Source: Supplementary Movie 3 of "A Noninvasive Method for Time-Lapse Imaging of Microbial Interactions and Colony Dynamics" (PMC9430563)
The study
The authors present BacLive, a way to image undisturbed bacterial colonies through the agar of a closed glass-bottomed dish by confocal microscopy, with an ImageJ macro that follows the sinking agar surface and trims the data.

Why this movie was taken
It is an example of two species interacting. Bacillus amyloliquefaciens FZB42 (cyan, CFP) and Pectobacterium carotovorum (green, GFP) were spotted 0.5 cm apart on LB agar at 28°C. This is a single-panel 3D rendering (Imaris) of a zone between the colonies, inside a bounding box; the viewing angle differs between the first and last frames. Z-stacks were typically taken every 30 min. Scale bar 40 µm. The printed clock runs from about 10:30 to 23:30 (read as h:min), whereas the caption says 18–36 h of interaction; the clock's zero point is not stated.

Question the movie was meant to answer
How do the edges of the two colonies change in position, shape and thickness over time?

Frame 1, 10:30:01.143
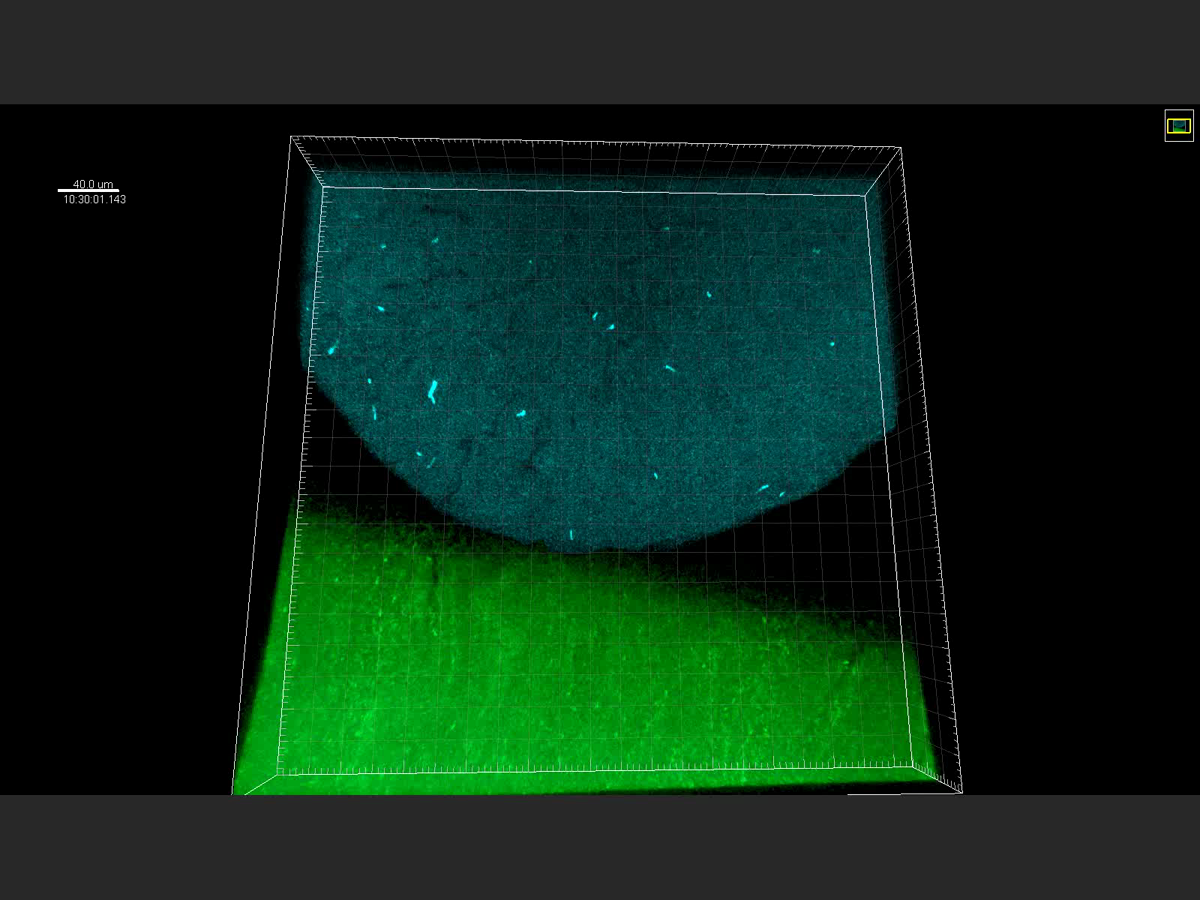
Two colonies of competing plant-associated bacteria share an agar surface. Bacillus amyloliquefaciens FZB42, marked by CFP, is a Gram-positive biocontrol species known to secrete surfactin, which helps colonies spread, and antibacterial polyketides such as difficidin and bacillaene. Pectobacterium carotovorum, marked by GFP, is a flagellated Gram-negative soft-rot pathogen. A colony spreads mainly because cells at its rim still reach fresh nutrients, divide and push outward, while matrix and surfactant affect how easily they move. Where two fronts approach, nutrient depletion and diffusing toxins can slow, deform or kill a rim. The experiment asks which edge advances, retreats or thickens.

The colonies, spotted 0.5 cm apart, have already grown to near contact. The Bacillus front is a smooth, sharply bounded lobe, suggesting cohesive, tightly packed cells. Its tip meets or slightly overlaps the Pectobacterium rim in this projection, while cell-free agar remains on both flanks, so no broad inhibition zone separates them here. The Pectobacterium signal thins into a grainy fringe, probably a shallow margin of sparser cells. CFP is weak across most of Bacillus but intense in scattered rod-like cells or short chains, perhaps reflecting uneven reporter expression. The two reporters' brightness cannot be compared as biomass.

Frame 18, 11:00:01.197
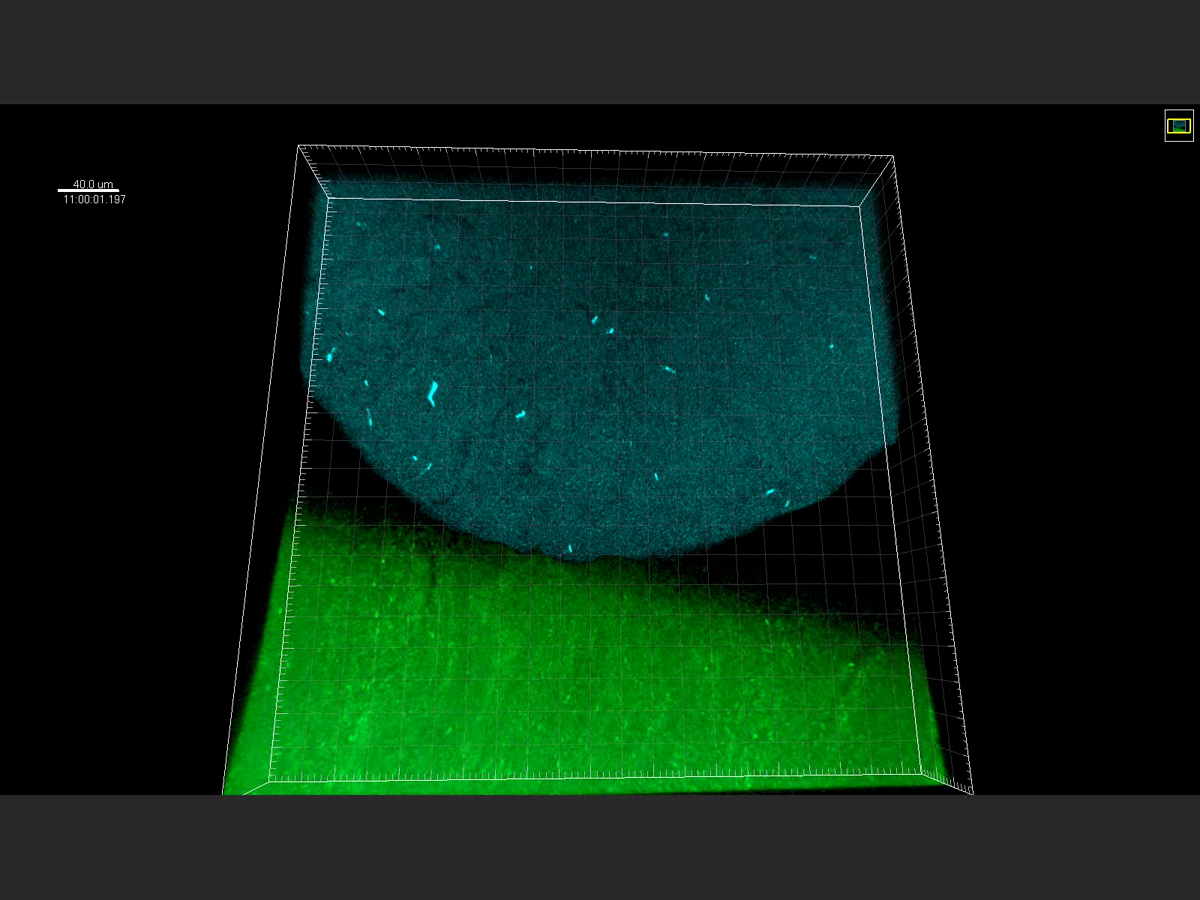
The Bacillus front is expanding radially, and nearly all of the movement comes from a band near its rim. Bright CFP-marked cells deep in the lobe hold their places, while those on either flank shift outward and the one at the tip is carried forward with the edge. The rim gains several micrometres in this half hour, more than the slight turn of the view explains. Growth and division near the margin would produce this gradient, because displacements from dividing cells add up toward the edge; surfactin or matrix swelling could also help cells slide. The front stays smooth and the marked cells keep much the same arrangement, which fits pushing as a cohesive sheet rather than individual swimming.

The Pectobacterium fringe barely moves, so Bacillus is the one closing the remaining agar gap. The Pectobacterium edge neither retreats nor visibly thins near the tip, so toxin killing is not evident; nutrient limitation or growth inhibition could both explain its slowness.

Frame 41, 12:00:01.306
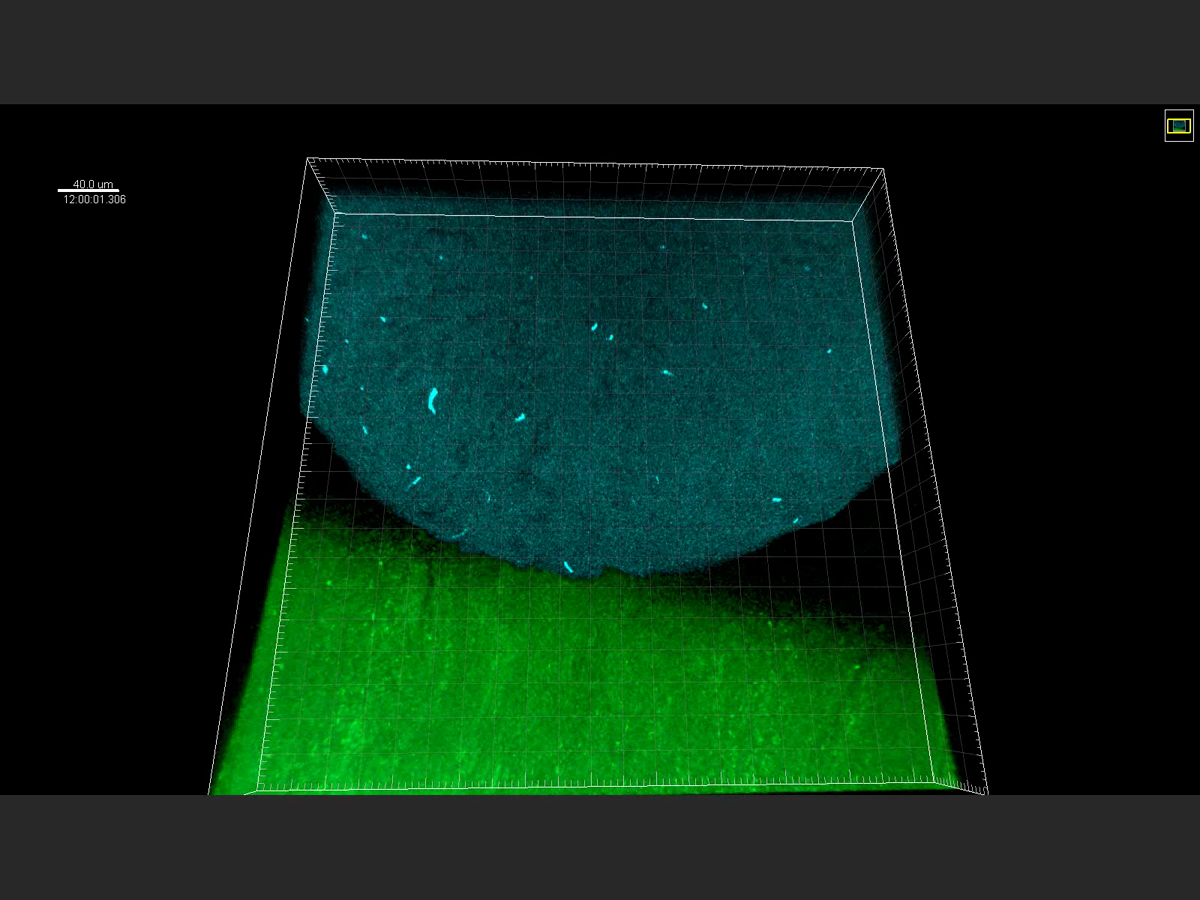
The Bacillus colony keeps pushing outward and now presses along a longer stretch of the Pectobacterium margin. Allowing for the turning view, its tip gains roughly 10-12 µm in the hour. CFP-bright cells near both flanks again move outward while those deeper in the lobe hardly shift, which supports growth concentrated near the rim.

The Bacillus edge has become finely scalloped where it meets Pectobacterium but stays comparatively smooth over open agar, so contact probably resists some parts of the rim more than others. The bright cell at the tip has tilted as it was carried forward, and another slender one lies nearly parallel to the rim on one side, as might happen when growing cells are compressed and sheared against an obstacle.

The Pectobacterium fringe neither advances appreciably nor opens a cleared zone. Bacillus now covers ground at the outer fringe, but this projection cannot show whether it climbed over those cells, pushed them aside or lysed them.

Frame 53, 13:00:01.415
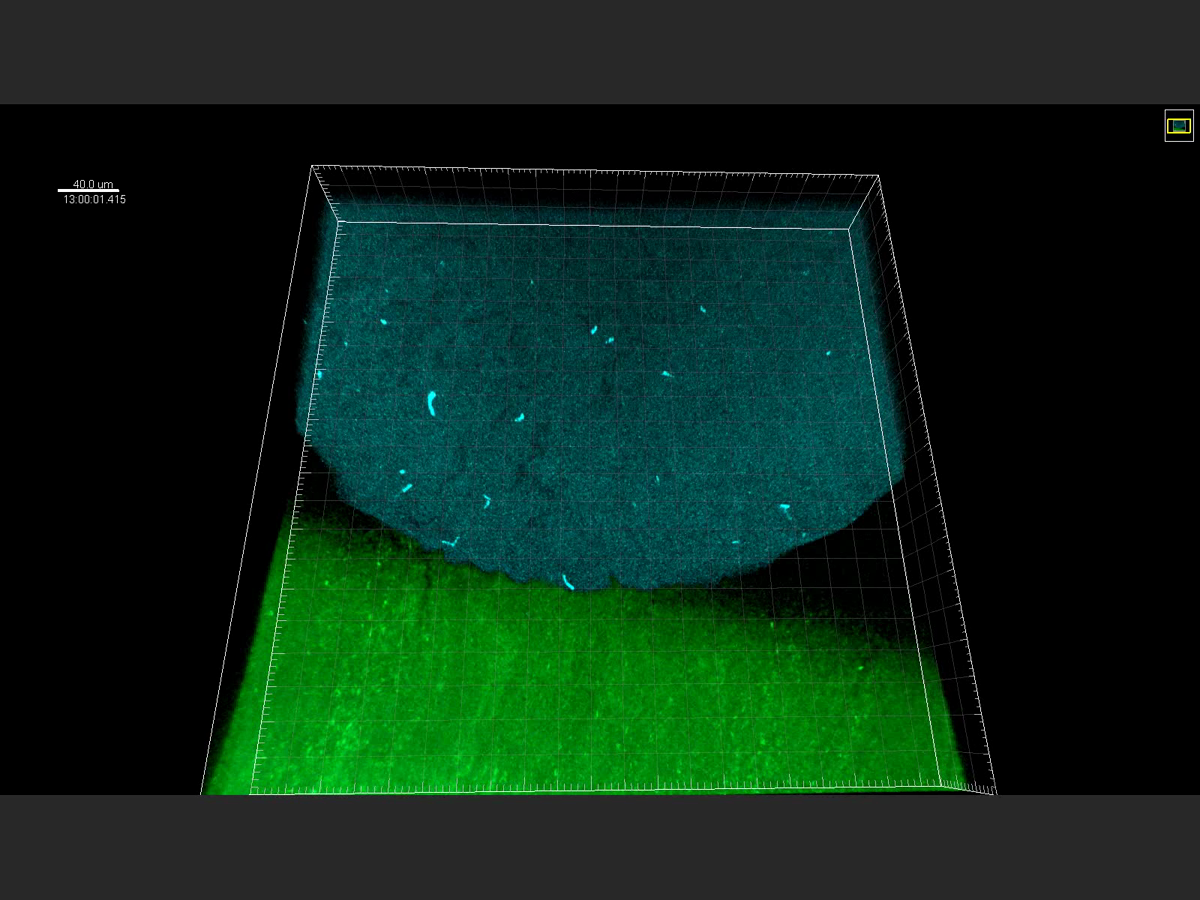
The Bacillus front keeps advancing over the Pectobacterium margin, the tip gaining roughly 11 µm this hour after allowing for the view. Deep CFP-bright cells stay almost fixed while those near both flanks and the tip move outward, so expansion still comes from the outer band.

Rim cells now look mechanically loaded. The bright rod or short chain at the tip has lengthened to roughly 12 µm and bent while staying at the edge, and two others near the contact side appear kinked. Buckling is a likely cause: daughters still joined end to end lengthen between crowded neighbours and a resisting front. Their brightening could mean more CFP or a turn into better view. The rim's scallops deepen and spread along the contact, while a small notch beside the tip persists, suggesting local obstruction.

The larger bright grains and dark streak just behind the Pectobacterium fringe hardly move. Bacillus is therefore not visibly bulldozing that colony backward; overriding or local displacement of sparse edge cells fits better, though lysis beneath the front remains possible.

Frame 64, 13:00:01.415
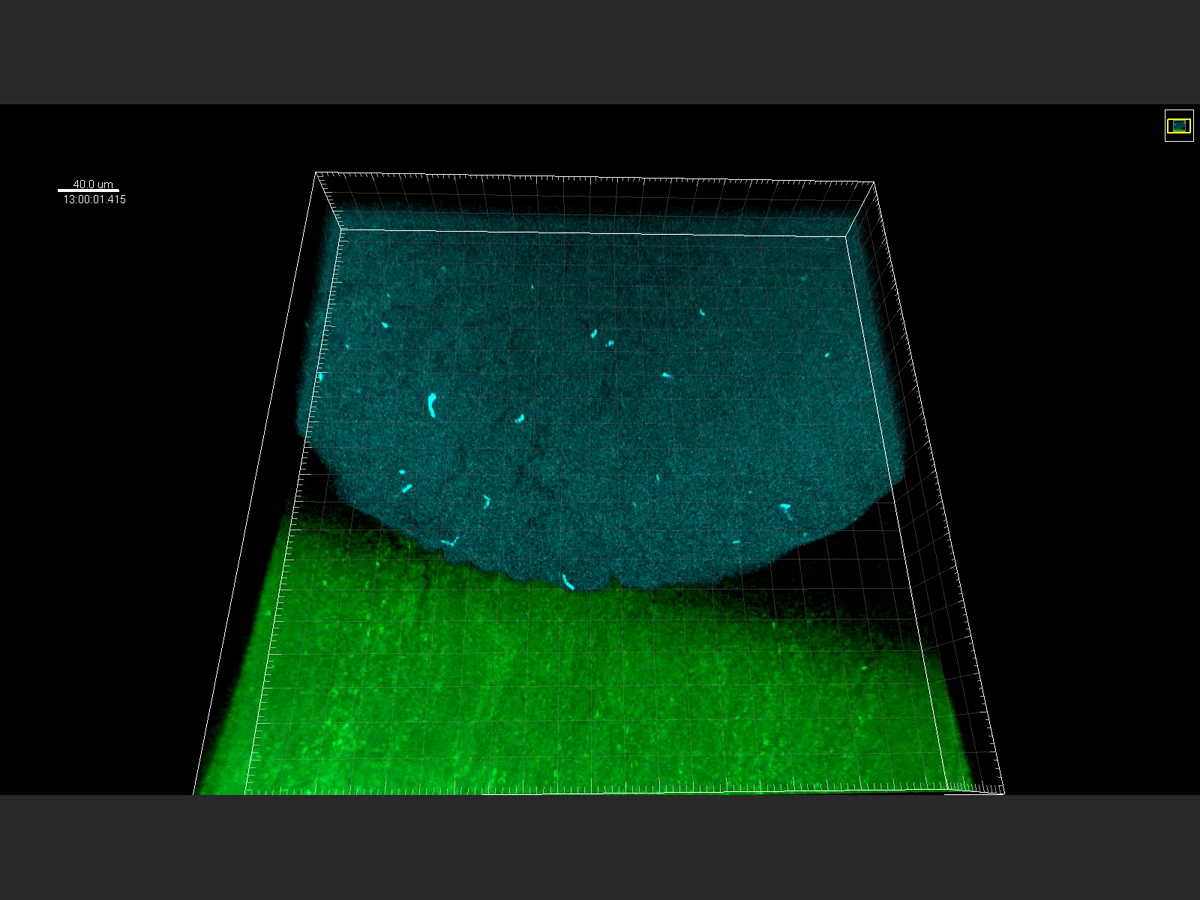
Neither colony can be said to have changed here: the clock stays at 13:00:01.415, so these are views of the same moment from a slightly turned angle. The bent CFP-marked rod or chain at the Bacillus tip, the kinked cells near the contact side, the scallops and the notch all persist, as do the Pectobacterium grains and the dark streak.

The pause does help test the growth reading. Turning the view alone shifts the deepest Bacillus cells slightly toward the front but leaves the tip almost in place, so the tip's earlier gains are unlikely to come from a turn of this kind and probably reflect real expansion. Small apparent drifts of deep cells deserve less weight. The new angle still does not reveal whether Bacillus lies over the Pectobacterium fringe or has displaced or lysed it.

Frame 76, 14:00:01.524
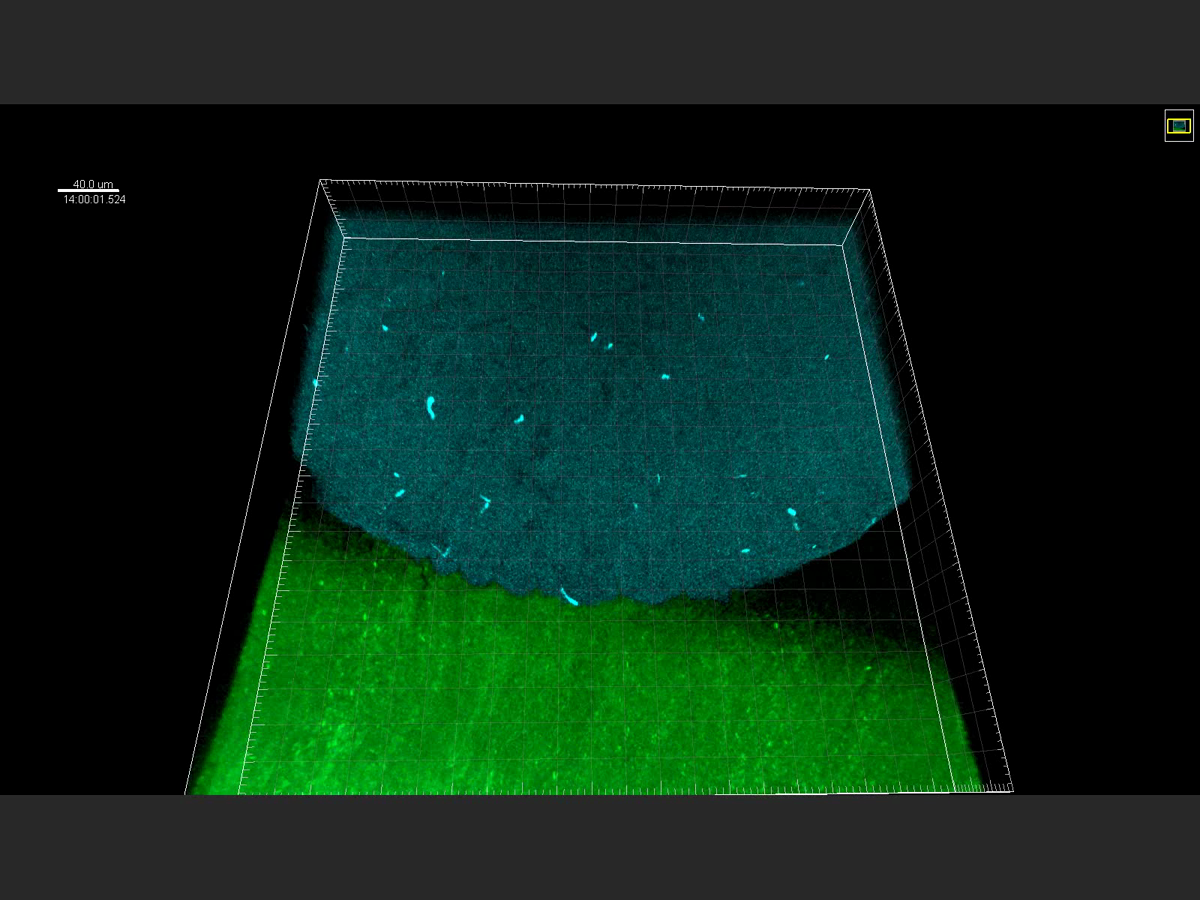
The Bacillus rim keeps growing outward, and its contact with Pectobacterium lengthens. The tip gains roughly 10 µm this hour, while CFP-bright cells deep in the lobe move only about as far as the turning view would carry them, so expansion still comes from the outer band. The flanks also close in on open agar, leaving a narrower cell-free wedge on one side. Contact has therefore not stopped Bacillus, and its rim probably still has usable nutrients.

The small notch beside the tip has become shallow while scallops spread along the contact, as if lagging cells caught up once a local obstruction was passed or spread over. The tip rod or chain keeps lengthening, from about 12 to 16 µm, and its curve looks gentler. The same lengthening in a single-plane companion movie of these colonies points to real chain growth, which could also relieve part of its earlier bend.

The Pectobacterium fringe stays put beside the wedge, with no clearing ahead of the Bacillus rim, so killing at a distance remains unsupported.

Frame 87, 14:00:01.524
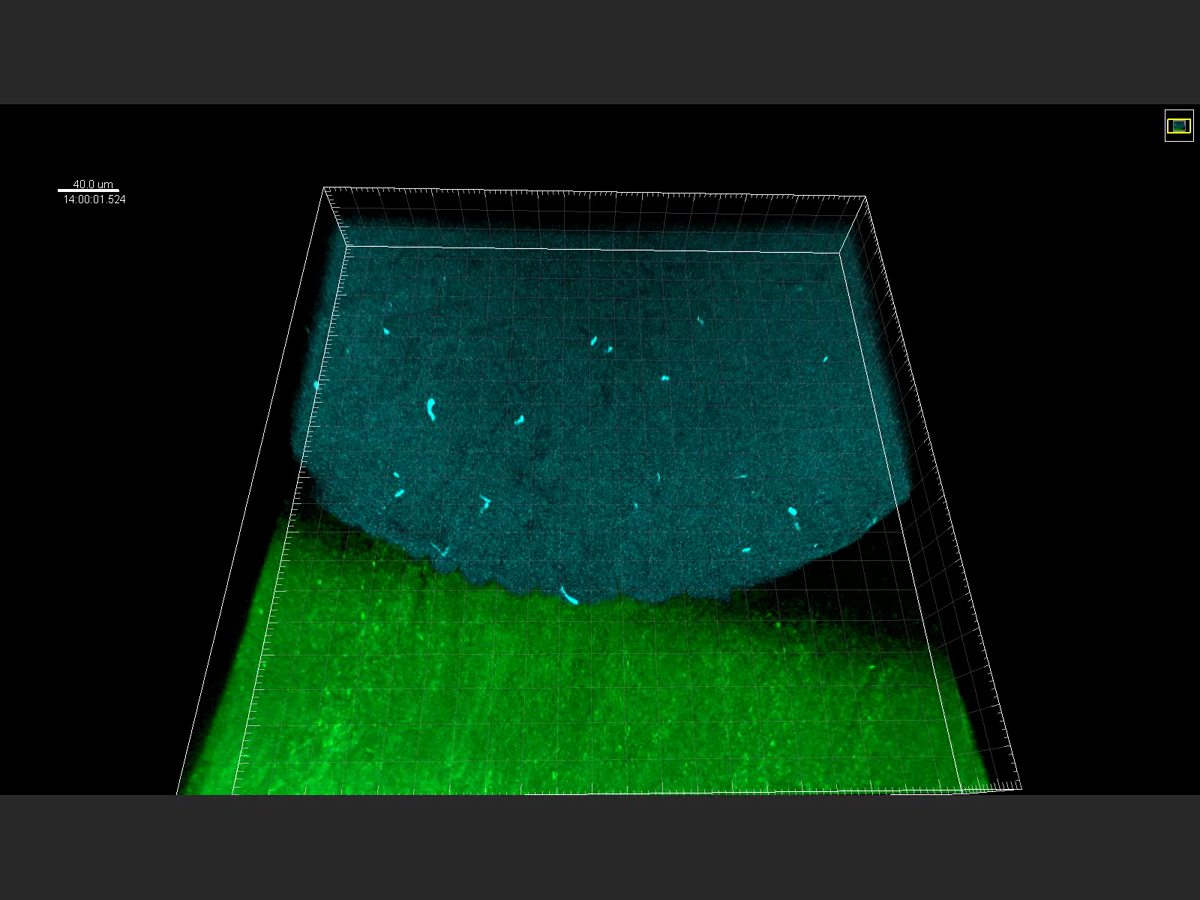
Neither colony grew or moved here, because the clock stays at 14:00:01.524 and only the viewing angle tips slightly. The long CFP-marked rod or chain at the Bacillus tip, the kinked cells along the contact, the scallops and the shallow notch all keep their form, as do the Pectobacterium grains and dark streak.

This persistence suggests the scallops belong to the rim itself and are not produced by one particular angle. The tip rod also keeps its length and gentle curve, which mildly favours real growth or straightening over the past hour, although so small a turn cannot exclude a tilt in depth. The Bacillus edge and the neighbouring Pectobacterium grains show no clear shift against each other. The turn is probably too small to reveal a height difference of a cell layer or two, so whether Bacillus overrides, displaces or lyses the fringe remains open.

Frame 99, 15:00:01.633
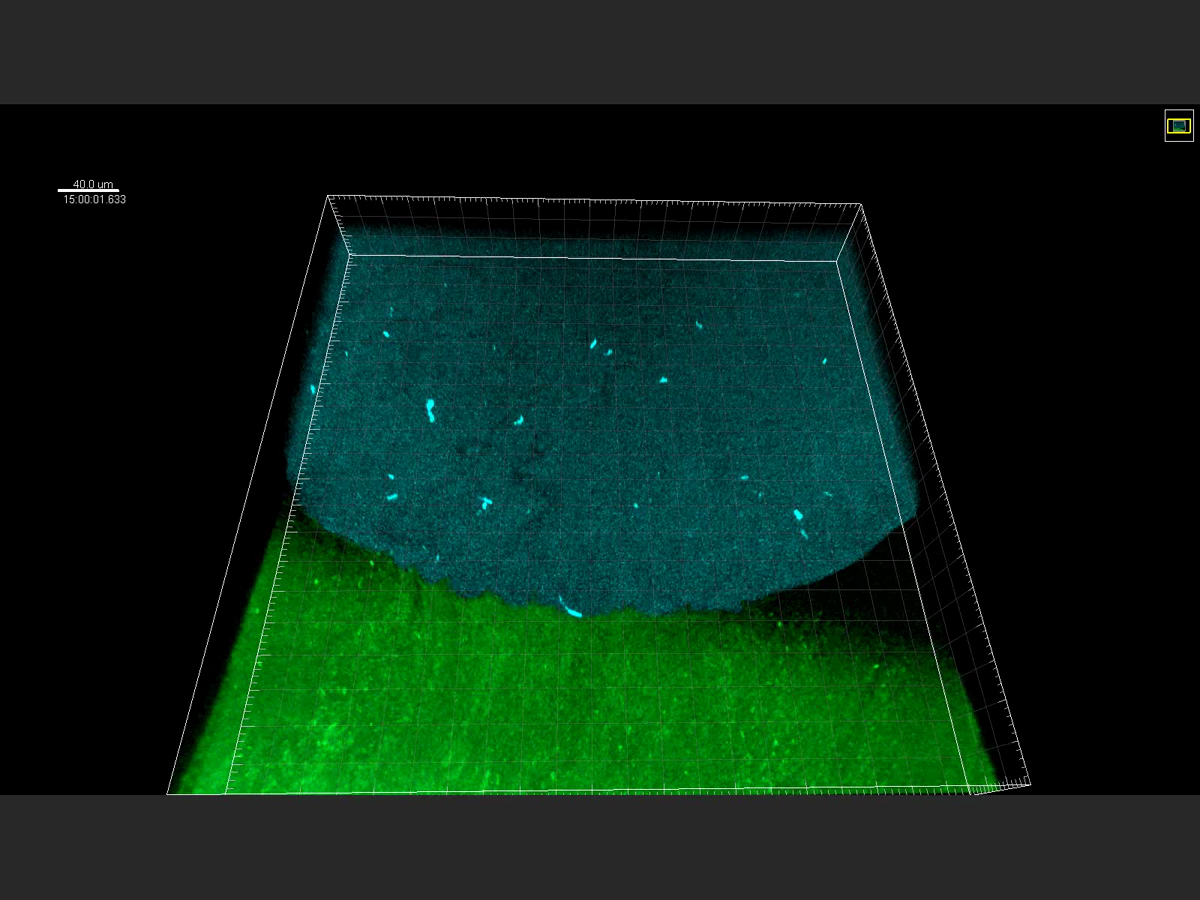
The Bacillus rim advances at a roughly steady pace, its tip gaining about 10 µm over the hour in two similar half-hour steps. Deep CFP-bright cells stay put while those near the flanks move outward, so the outer band still drives growth. Bacillus narrows both agar wedges and remains scalloped along the contact. Pectobacterium grains beside it stay in place, so Bacillus is still not bulldozing that colony, and no cleared zone precedes it.

Part of the tip rod or chain now lies more nearly along the rim, as expected if the advancing edge is sheared against resistance. Some CFP-bright cells near the open flank vanish within the first half hour, and a slender one near the contact fades. They may have left the rendered depth, diluted their CFP or lysed; their loss alone does not show killing by Pectobacterium.

Behind the front, dark branching lines become clearer within Bacillus, perhaps shallow folds, thinner patches or cells with little CFP.

